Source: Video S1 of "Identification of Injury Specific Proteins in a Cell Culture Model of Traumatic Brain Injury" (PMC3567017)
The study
The authors cut a mixed culture of mouse neurons, astrocytes and oligodendrocytes with a scalpel as a model of brain trauma. They look for proteins specific to injury in the cells and medium, and use time-lapse imaging and staining to study how the cells respond. The cells come from E14 C57BL/6 mouse cortex, grown as neurospheres, then plated as single cells and differentiated for 8 days. The culture is described as free of microglia.

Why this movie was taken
It shows a living culture cut just before filming; a companion movie shows an uncut culture. It is a single greyscale transmitted-light view (phase-contrast in appearance), with no fluorescent markers. The authors recognise neurons by round to oval bodies with an axon and dendrites, and astrocytes by round nuclei and an often vacuolated look; oligodendrocytes are few and hard to recognise. The caption gives one image every 10 min for 24 h, played at 7 frames per second (the methods say every 5 min). A small label at lower left seems to read 10 µm, but is hard to read.

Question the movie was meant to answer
How do the different cell types behave near a scalpel cut over the following day, in movement, shape and division?

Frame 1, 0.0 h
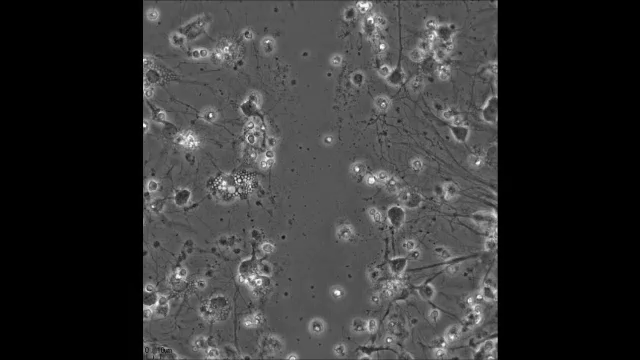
This culture is a simplified piece of cortex. Neurons send axons and dendrites across a layer of flat astrocytes, which normally buffer potassium, clear glutamate and support the neurons, with a few oligodendrocytes that cannot be picked out here. The scalpel has just removed a strip of this network, severing processes and rupturing cells. In other injury models, damaged cells leak ATP, glutamate and intracellular proteins, and astrocytes respond with hypertrophy, process extension, division and uptake of debris. Without microglia, astrocytes are the likeliest cells to clear the dead, so the movie tests how each cell type reacts on its own.

At this moment the injury is fresh and no repair is visible. The lane is almost bare, holding only scattered rounded, refractile cells, probably dying or detached, and specks likely shed from torn cells. Along both margins, neurons keep compact, dark oval to triangular bodies, and on the right bank many still carry long neurites, so they survived the cut itself. Fine beaded fragments at the edge are probably severed processes. On the left bank, a cell packed with round vacuoles is probably an astrocyte; whether the vacuoles hold engulfed material, lipid or fluid cannot be told from one frame.

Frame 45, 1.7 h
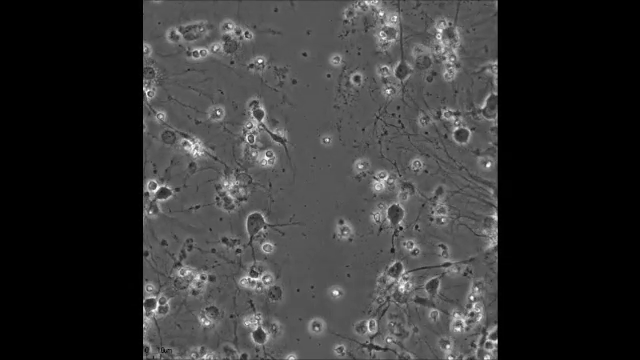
Cells on the left bank have become motile within an hour, before any repair of the lane. A cell with a compact, neuron-like body already had a leading process lying along the margin, and its soma moved up that process by about two body lengths, mostly between 0.2 and 0.9 h. It then stopped and put a branching process into the lane, while a thin trailing process still ran back to its old site. This resembles the saltatory migration of young neurons, in which the cytoskeleton hauls the nucleus into the leading process, so the cell may be an immature neuron or a progenitor. Its neighbour extended a process to the cut edge, tipped by a branched growth-cone-like end.

The presumed astrocyte lost most of its refractile vacuoles between 0.3 and 0.6 h and became lumpy. Fusion, release or degeneration could each explain this. On the right bank, one neuron now has a short, bulb-tipped process, probably retracted. No division is visible.

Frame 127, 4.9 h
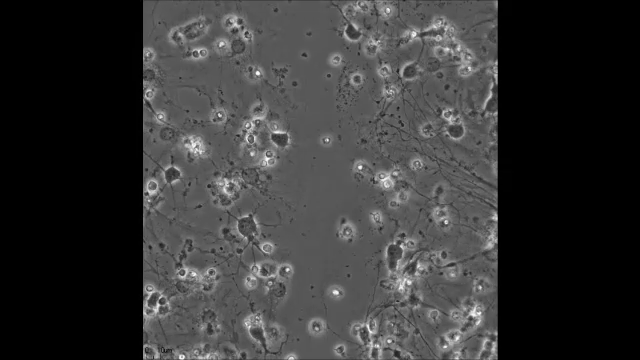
Several compact cells on both banks are now migrating, but they move within the banks and along the cut margin rather than across the lane. The clearest is the left-bank cell that had sent a process to the edge. A swelling formed in that process ahead of the soma, then between 2.3 and 2.8 h the soma jumped into it, and by 4.9 h the long leading process was gone. This two-step advance supports the saltatory, nucleus-hauling migration proposed earlier, probably driven by microtubules and actomyosin.

The first migrant stayed at the margin, rounded up, shortened its process into the lane and became multipolar, perhaps sampling for a new direction. On the right bank, the neuron-like cell whose bulb-tipped process I read as retracting did shorten it, but then moved about two body lengths the same way, so the process was not simply a failing stump. Another dark cell appeared at the right margin by 3.3 h. The presumed vacuolated astrocyte barely changed, and no division or bridging is visible.

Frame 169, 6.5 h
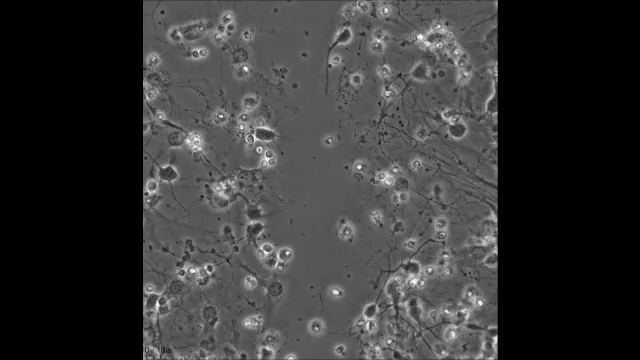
The first division is now visible, in a cell that looked neuron-like. The large multipolar cell on the left bank, apparently the first migrant, pulled in its fine processes from about 5.7 h, was round and bright-edged at 6.3 h, and by 6.5 h had become two smaller cells, both already bearing processes. A mature neuron does not divide, so this was probably a progenitor, neuronal or of the oligodendrocyte lineage. Its earlier pause may have been preparation for mitosis rather than sampling for direction. One division cannot show that injury triggered it.

At the upper right margin, a compact cell repolarised after 6.0 h and grew a leading process several soma lengths long within about half an hour, with its soma shifting after it. The process enters the lane but runs along it, so bare substrate is no barrier to outgrowth. By contrast, the left-bank cell that had jumped to the edge backed off by about a body length. Nothing bridges the cut.

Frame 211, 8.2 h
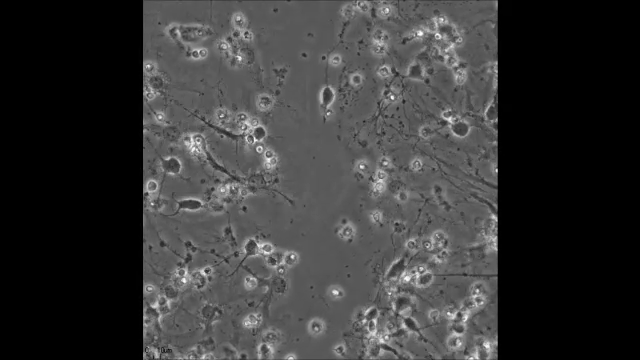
Migration now outpaces visible proliferation, and some cells head for the cut, although none crosses it. In the upper lane, the cell with the long leading process moved its soma about three body lengths along that process, mostly after 7.1 h, leaving a thin trailing thread. After its tip met a refractile fragment, the process shortened and the fragment moved back with it, so the tip probably held it under tension. That shows adhesion, not engulfment.

The two daughters took different routes. One shot deeper into the left bank between 7.6 and 8.2 h, while its sister crept along the margin, so the wound does not simply attract both.

Two elongated cells, possibly precursors or astrocytes, now advance through the left bank, one past a dispersing refractile cluster. Its process reaches the lane. On the lower right bank, a compact cell moved several body lengths toward the margin, trailing a straight process, then reached a cell cluster. No new division is visible.

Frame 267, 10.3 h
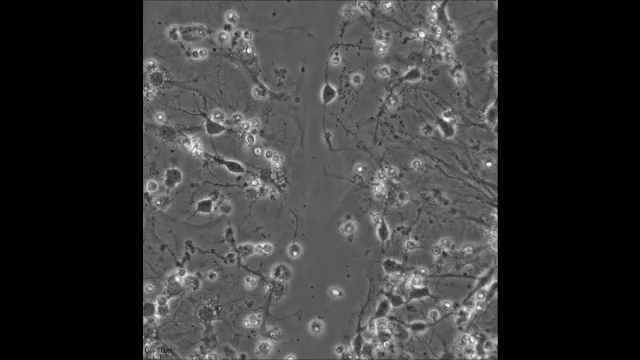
The first clear loss of a cell during filming strikes one of the two daughters. The sister that stayed at the margin, its soma pressed against refractile bodies, shrank to a dense spiky form by 8.9 h, then lost its contrast in place by 9.3 to 9.6 h, leaving a pale granular body. It probably died about three hours after its birth. In the same kind of culture, neurons often die after their somata touch dead cells (PMC3312890), but this view cannot show the cause here.

A second division has probably occurred. On the lower right bank, one round cell at 9.2 h is replaced at 9.6 h by two smaller, touching cells that then separate and grow processes. Mitosis itself was not caught.

The banks also begin to reclaim the lane: from about 8.5 h fine processes and thin margins spread in, and by 10 h the bare strip in its middle stretch is about half as wide.

The migrants shuttle reversibly. The upper-lane cell advanced its soma until about 9.6 h, then drew it back to its 8.2 h position, leaving a swollen process bent toward the right bank, perhaps because tension shifted between adhesions. On the left bank, an elongated cell reached the margin near 9 h, turned its process along the cut, then retreated about two soma lengths, which favours a neural precursor over an astrocyte. A broad, granular cell, possibly an astrocyte, extends a process into the lane. No complete bridge is visible.

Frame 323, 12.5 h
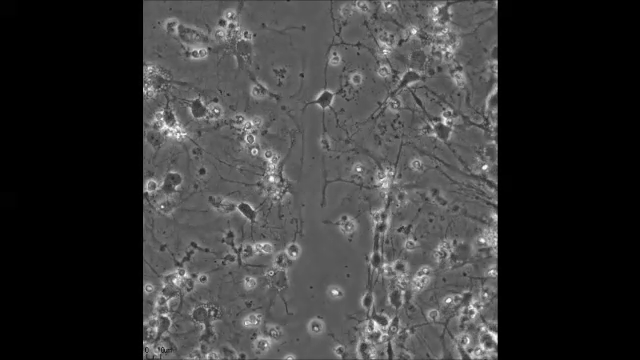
Migration is becoming collective on the lower right bank. From about 11.1 h, elongated cells leave the cluster there and align along the cut, extending long parallel processes past the next cells up the margin. By 12.5 h several compact somata sit in file on these tracks. This resembles the chain migration of neuronal precursors, in which cells use each other's processes as a substrate, and may explain why they follow the margin rather than enter the bare lane.

Outgrowth from both banks has meanwhile narrowed the bare lane again, to about one soma width in its middle stretch by 12 h, and left a strip with nearly straight edges. Processes, not somata, have claimed this ground.

On the left bank, the elongated cell continued its retreat, passing the refractile cluster and leaving a long thin process anchored near the vacuolated cell. Below it, the surviving daughter, stationary since 8.4 h, extended a process toward the lane by 11.8 h, then its soma jumped about two body lengths between 12.2 and 12.5 h, another saltatory advance.

The upper-lane cell backed up, returned after 11.4 h and became multipolar. One new process nearly reaches the opposite margin, but contact is uncertain. No clear division is visible.

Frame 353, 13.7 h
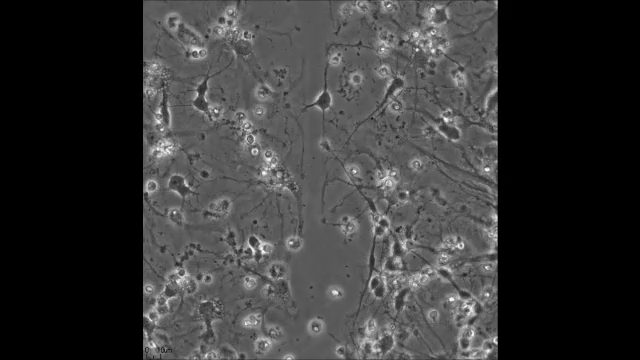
The chain on the lower right bank loosens into individual migrants. By 13.1 h its somata bunch together, and by 13.7 h one front cell sends a long process diagonally up to the knob on the upper-lane cell's trailing process. Another sends a long process back into the lower lane, while an elongated cell heads deeper into the bank. The file was therefore temporary, probably held by weak, reversible adhesions. Within it, a rounded, bright-edged cell at 12.7 h is a touching pair at 12.8 h, which could be a division or a neighbour arriving from below.

On the left bank, the jumping daughter reached the refractile bodies where its sister had faded by 12.9 h and stalled there, suggesting adhesion or obstruction, with no engulfment visible. Farther up, another compact cell grew a leading process to the granular cell, and by 13.7 h a swelling appeared ahead of its soma, often the prelude to nuclear translocation.

The upper-lane cell pruned side processes without advancing. A right-bank cell became bipolar and shifted toward the lane. The cut remains open.

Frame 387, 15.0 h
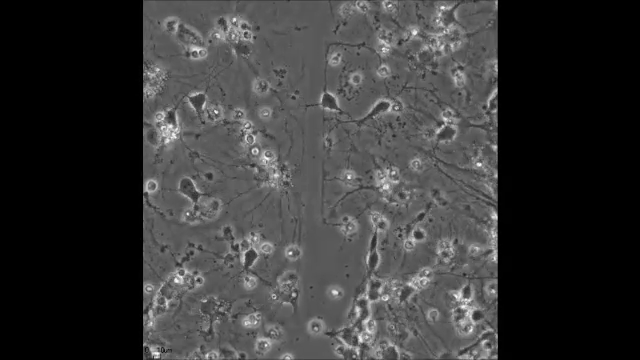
The chain on the lower right bank has re-formed and changed course, so its loosening at 13.7 h was a pause rather than its end. The long process to the upper-lane cell's trailing process was lost by 14.6 h, while compact somata moved into file down the cut edge, led by processes reaching into the lower lane. The cells probably regrip one another and the margin with each reorientation. One cell in the bank behind them rounded up after 13.9 h and stayed compact without dividing.

The upper-lane cell shortened and became multipolar. Its right-bank neighbour swung its leading process toward it and shifted its soma about one body length toward the lane, mostly after 14.6 h. Their processes now appear to meet, though on the same side of the cut.

On the left bank, the swelling I took as a prelude to a jump gave only a brief advance. By 15.0 h that soma had slipped back and its leading process had thinned, perhaps because traction failed. The cut remains open.

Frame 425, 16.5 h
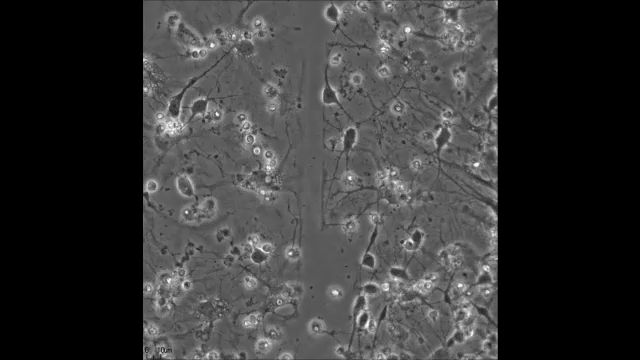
Contact between migrating cells now appears to redirect them. The upper-lane cell lost its process toward the opposite margin by 15.5 h, as its right-bank neighbour came in until their somata nearly touched. By 16.0 h they had parted: the upper-lane cell drew back up the cut edge and its neighbour turned down the bank, sending out new processes. This resembles contact inhibition of locomotion, in which touching cells collapse protrusions and repolarise away, though residual tension could also pull them apart.

The lower right chain also reversed. It streamed down the edge until about 15.5 h, then several somata ran back up by 16.0 h. By 16.5 h most had separated into compact cells, supporting weak, reversible adhesion. No mitosis is visible among them.

On the left bank, the cell beside the refractile cluster built a thick leading process to the granular cell, its soma barely following. The cell beside the vacuolated cell extended a process by 16.0 h, then withdrew it, gained bright inclusions and became a paler, bright-edged oval by 16.5 h. Lost contrast with inclusions fits early degeneration better than mitotic rounding, though neither is proven. The cut remains open.

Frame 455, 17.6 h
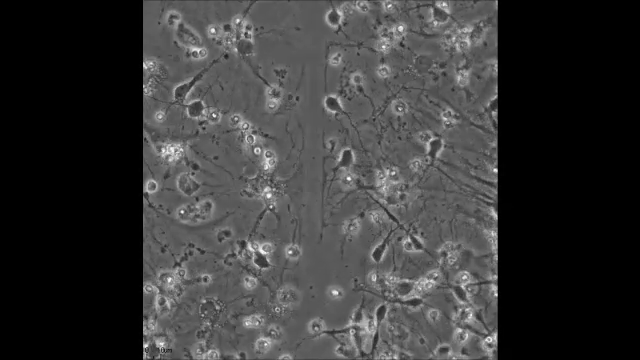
Release of an old adhesion now appears to let a stalled left-bank cell move. Its soma had barely followed its thick leading process while touching the refractile cluster. Between 16.9 and 17.0 h the cluster shifted abruptly away with the pale body beneath it. The soma then advanced about one body length until 17.4 h, as the leading process shortened and thickened. The cluster was probably a rear tether, although the body carrying it could have moved by itself.

The pale oval cell lower in the bank flattened into a broad, granular shape without recovering its dark soma or its processes, so degeneration is likelier than respreading. The granular cell thickened a process to a refractile round cell, showing contact but not engulfment.

The upper-lane cell withdrew its process along the cut and turned into the bank, consistent with repulsion. The lower right chain dispersed, and one migrant's process reached the stranded refractile cell; a fine extension beyond may nearly span the lane. No division is clear.

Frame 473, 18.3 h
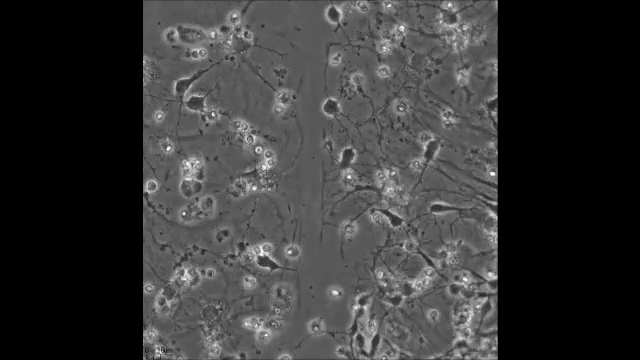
Contact again appears to send migrating cells apart. On the right bank, two compact cells ran up the diagonal process and crowded together by 17.9 to 18.0 h. By 18.3 h one had moved about two body lengths deeper into the bank, while the other pointed a process toward the cut. This fits contact repulsion; two somata were already present, so it was not division. The upper-lane cell lost its thick process into the bank and rounded up at the margin.

On the left bank, the compact cell stalled against refractile round cells repolarised, stretching its soma into a tapered process that reaches the lane edge by 18.3 h.

The refractile cluster moved mostly after 18.0 h and now abuts the flattened granular cell, leaving a small piece behind. Its continued travel suggests a motile or pulled body, which weakens my rear-tether explanation. Uptake is not visible.

The lower right migrants thinned their process to the stranded cell and lined up again along the margin. No bridge or division is clear.

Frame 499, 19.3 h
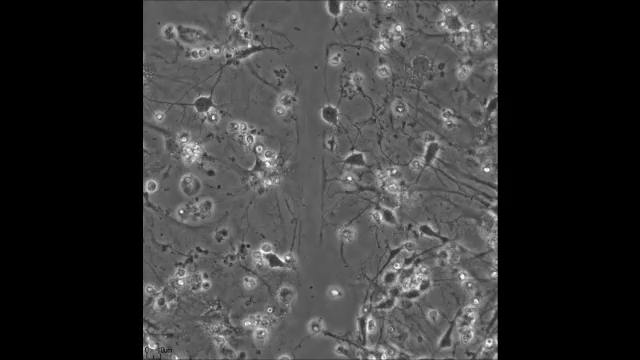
Migration along an already established process now carries a left-bank cell toward the cut. The soma that had crept behind its thick leading process advanced several body lengths from 18.3 to 19.3 h, reaching the granular cell and leaving a long, thin trailing fiber. Its leading process had already run past that cell toward the lane by 18.7 h, probably giving the traction to pull the soma. Its compact neighbor stayed and became multipolar.

The refractile cluster separated from the flattened granular cell, so their contact was temporary, with no uptake visible.

On the lower right bank, the line broke up again, and by 19.2 h compact somata ringed a group of refractile cells, perhaps adhering to them or to shared debris. Just above, two somata diverged after 19.0 h where one had been prominent; a nearby migrant probably arrived, but division cannot be excluded.

The compact cell at the lower left margin lost its tapered process and shifted its soma toward the edge, against a round cell. The cut remains open.

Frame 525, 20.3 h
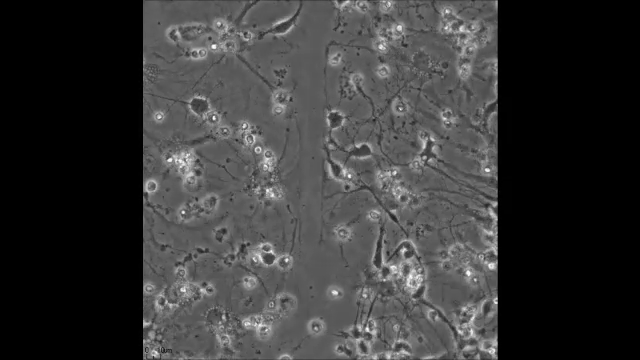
Leading processes meet the cut and turn along it, so migrating cells still treat the margin as a guide. On the upper left bank, the soma that reached the granular cell passed it and advanced about two body lengths, dropping most of its trailing fiber. Its leading process touched the lane edge by 19.8 h, then bent up along it by 20.2 h, probably because adhesion is better beside the bare strip than on it.

On the lower right bank, the ring around the refractile group came apart, so adhesion there was temporary. One compact cell just above it ran up to the margin, mostly after 19.8 h, while slender somata lined up behind on a shared diagonal process, another chain, now pointing toward the cut. Others went down.

Two resident cells are failing. On the right bank, a multipolar neuron that had barely moved since the cut began to shrink at 20.0 h, and bright spaces opened beside its narrowing soma. On the left, the flattened granular cell faded to a pale disc with a bright core, now overlapped by the refractile cluster, so it is probably degenerating; uptake is unproven. Below it, the lumpy vacuolated cell showed a thin link to a presumed astrocyte at the margin at 20.0 h. No division or bridge is clear.

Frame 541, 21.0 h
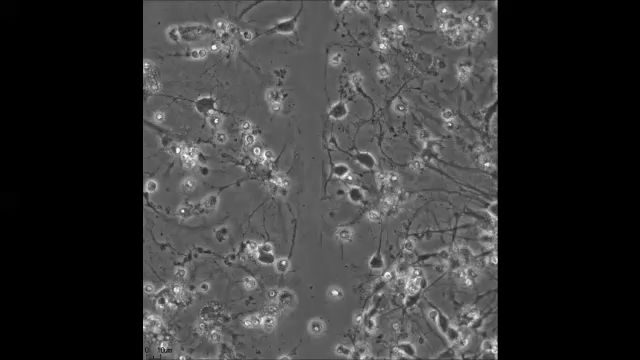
The chain that pointed toward the cut on the lower right bank dissolves, yet one of its members still reaches the margin group. On the shared diagonal process, the slender soma first slid away from the lane by 20.5 h, then reversed and ran back up by 20.8 h to crowd against a compact cell at the edge. By 21.0 h both had rounded and parted, again consistent with contact repulsion; the three compact cells here are accounted for by this arrival, not division. The elongated cell behind rounded up in place while its process thinned, so polarity and traction seem to be lost cell by cell.

Deeper in the bank, a process lengthened toward the refractile group from 20.5 h, and an elongated cell approached it.

The shrinking right-bank neuron has probably died. Its soma drew into a star between bright spaces, held that shape until about 20.7 h, then lost its contrast in place by 21.0 h, while its long processes remained. This loss comes a full 20 h after the cut, in a cell that survived the injury itself; the movie does not show why. On the left, the pale disc of the granular cell collapsed to a small refractile body.

The upper-left migrant stalled at the edge, its leading process thinner. No cell crosses the cut.

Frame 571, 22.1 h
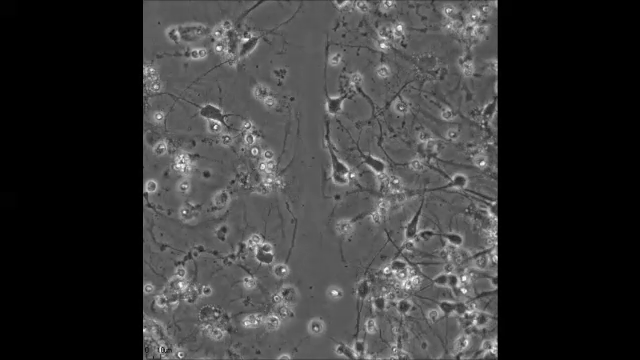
Traffic on the lower right bank now turns deeper into the network, with cells hauling themselves along long leading processes. From the refractile group, one cell sent a process far up the bank by 21.6 h. Its soma stretched into that process and advanced several body lengths by 22.1 h, mostly after 21.7 h. A second cell crept forward as its process shortened to a bulb-tipped stub, consistent with traction against an anchored tip. Farther up, another soma came in beside long neurites, which may serve as tracks. Paired somata appear below, but no mitotic rounding, so crowding is likelier than division.

At the cut edge, one compact cell stretched along the margin toward the upper-lane cell, while a neighbour ran up behind until their somata could no longer be separated.

The upper-left migrant proved only paused: mostly after 21.6 h it retreated to the granular cell, leaving a thin process at the edge, while a long fibre now runs beyond into the bank. The lane remains unbridged.

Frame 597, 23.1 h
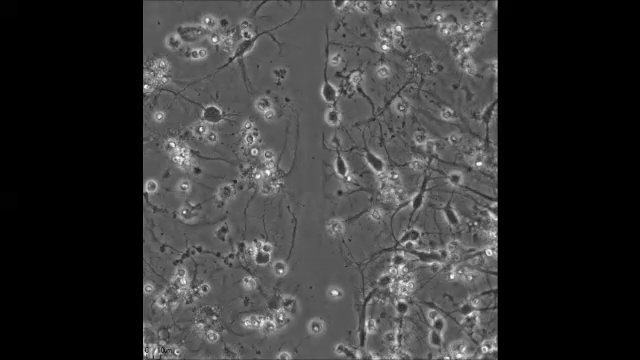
Contact and reversal again govern migration. At the right cut edge, the two crowded somata climbed together toward the upper-lane cell, then separated by 23.0 h. By 23.1 h one had rounded up against that cell, while the other sat about two body lengths below, so the inseparable pair at 22.1 h was close packing rather than fusion.

Deeper in the bank, the cell following its long leading process advanced until 22.5 h, then slid back after 22.6 h and met a cell coming up from the refractile group. By 23.1 h one soma had moved up again; which one is uncertain. Near the margin, a process pointing into the bank was lost as a thick one formed down the edge, suggesting repolarisation.

On the left bank, the upper migrant grew a side process into the bank while keeping its fibre at the edge, probably holding competing adhesions. The compact cell near the lower margin briefly raised a branched process, then withdrew it. Two somata that touch on the lower right at 23.1 h were separate at 22.8 h and ran together, so this is crowding, not division. Nothing bridges the lane.

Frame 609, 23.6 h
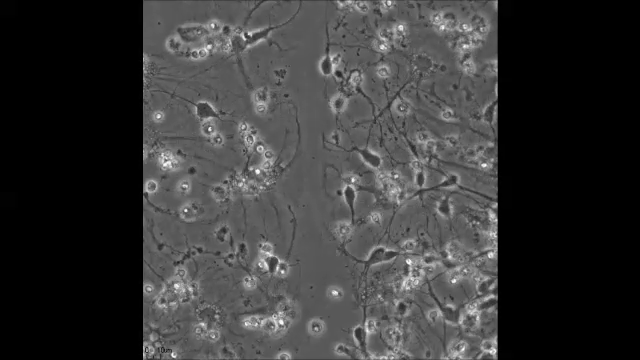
Contact is again followed by separation at the right cut edge, and the lane ends the day unbridged. The upper-lane cell climbed more than one body length along its leading process, while the rounded cell against it shifted toward the bank. The cell below drew in its upward process, became compact by 23.3 h, then ran down the margin with a new process pointing the same way. This fits contact-driven loss of polarity and regrowth, though it was not touching them.

On the lower right bank, two crowded somata hauled toward the cut along a process that reaches the margin. Another soma slid down the edge. The pair that had run together lower in the bank came apart again, a brief contact between migrants.

On the left bank, the upper migrant's soma moved back into its edge-directed process as its opposite process thinned, so the edge adhesion probably won. Beside it, straight fibres appeared as a refractile cluster flattened or moved away, possibly from a spreading astrocyte. Movement and reshaping clearly exceed visible division here.

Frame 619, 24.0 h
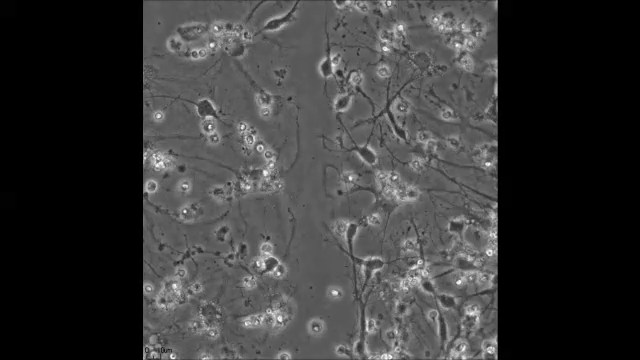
Migration along anchored processes continues to the end of the day, without closing the cut. On the upper left bank, the migrant's soma pulled free of the granular cell by 23.9 h and advanced into its edge-directed process, leaving a thin trailing thread. This supports my reading that the edge adhesion won the tug-of-war.

On the right bank, a compact cell ran several body lengths up to the crossing of long neurites, probably using them as tracks, while another moved to the refractile group, where its soma became hard to separate from its neighbours. The cell running down the margin drew its soma along its process to the crowded pair, whose profile reshaped into a three-armed form. It is unclear whether both somata remain there.

Lower in the bank, a broad dark soma gave way to several separate ones in file. No mitotic rounding was caught, so dispersal of crowded cells is likelier than division. After 24 h the lane remains unbridged: these cells reposition much more than they repair.

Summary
This injured cortical network responds mainly by repositioning cells and partly regrowing processes, not by closing the gap. The cut left a lane with rounded, probably dying cells and torn processes (0.0 h). Within an hour, compact neuron-like cells began to migrate. They followed a leading process, sometimes formed a swelling in it, and moved the soma forward in jumps (0.2–0.9 h, 2.3–2.8 h), as migrating young neurons do, probably using microtubules and actomyosin. One such cell divided at 6.3–6.5 h; one daughter faded and probably died by 9.6 h. Another division was probable at 9.2–9.6 h. Between about 8 and 12 h, processes and thin margins from both banks narrowed the bare lane in its middle stretch to roughly a quarter of its width, then halted at a nearly straight strip. From 11.1 h, cells on the lower right bank formed temporary chains that broke up, re-formed and reversed, which suggests weak adhesion. Contacts were often followed by separation and repolarisation (16.0, 18.3, 21.0 h). Two further cells probably died late, one on the left bank (16–21 h) and a resident neuron on the right (20–21 h). At 24.0 h no complete cellular bridge was evident.

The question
The movie answers partly. Movement is clear: compact neuron-like cells migrate, reverse and follow the margins (0.2–2.8, 10.3, 16.5, 24.0 h), while presumed astrocytes mostly stay in place. Shape change is also clear: migrating cells switch between rounded, bipolar and multipolar forms, and the vacuolated cell lost most of its vacuoles at 0.3–0.6 h. Division is rare, with one clear case (6.3–6.5 h), one probable (9.2–9.6 h) and one possible (12.7–12.8 h), though crowding may hide others. Cell identity rests on morphology, and oligodendrocytes cannot be recognised. In the uncut companion movie, process-bearing cells also change position and shape; the authors' caption reports less vigorous, undirected migration and fewer divisions there. One crowded field of each does not let me confirm that difference in amount, so injury as the cause rests on their wider comparison.

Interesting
1. Processes reclaim the damaged border, then turn along a nearly straight inner edge (12.0–24.0 h). In the same culture model, neurons grow along the cut without overstepping the boundaries the scalpel leaves on the glass (PMC3312890). Lost coating or a scored groove could each explain this. I am confident of the pattern but not its cause. Recoating the cut, or removing cells while sparing the coating, would test this.

2. A migrating, process-bearing cell divided (5.7–6.5 h), and its daughters met different fates. One, pressed against refractile bodies, faded by 9.6 h; the other came to rest against bodies at the same place by 12.9 h and was still dark and active at 23.5–24.0 h. In related movies most neurons touching free corpses died, 21 of 26 (PMC3312890), so the survivor is notable. The lineage and cause of death are unknown. Tracking contacts with a caspase reporter, then staining for doublecortin, Sox2, Olig2 and GFAP, would test this.

3. Several refractile cells in the lower lane persist almost unchanged for 24 h, and no engulfment was clear elsewhere. Astrocytes in this model can gather and engulf corpses but store them rather than degrade them (PMC3312890), so those in the lane may simply be out of reach. Persistence is clear; death of these bodies is presumed, although one watched cell ended as a similar body (20.8–21.1 h). Viability dyes, pH-sensitive labelled debris and added microglia would test this.

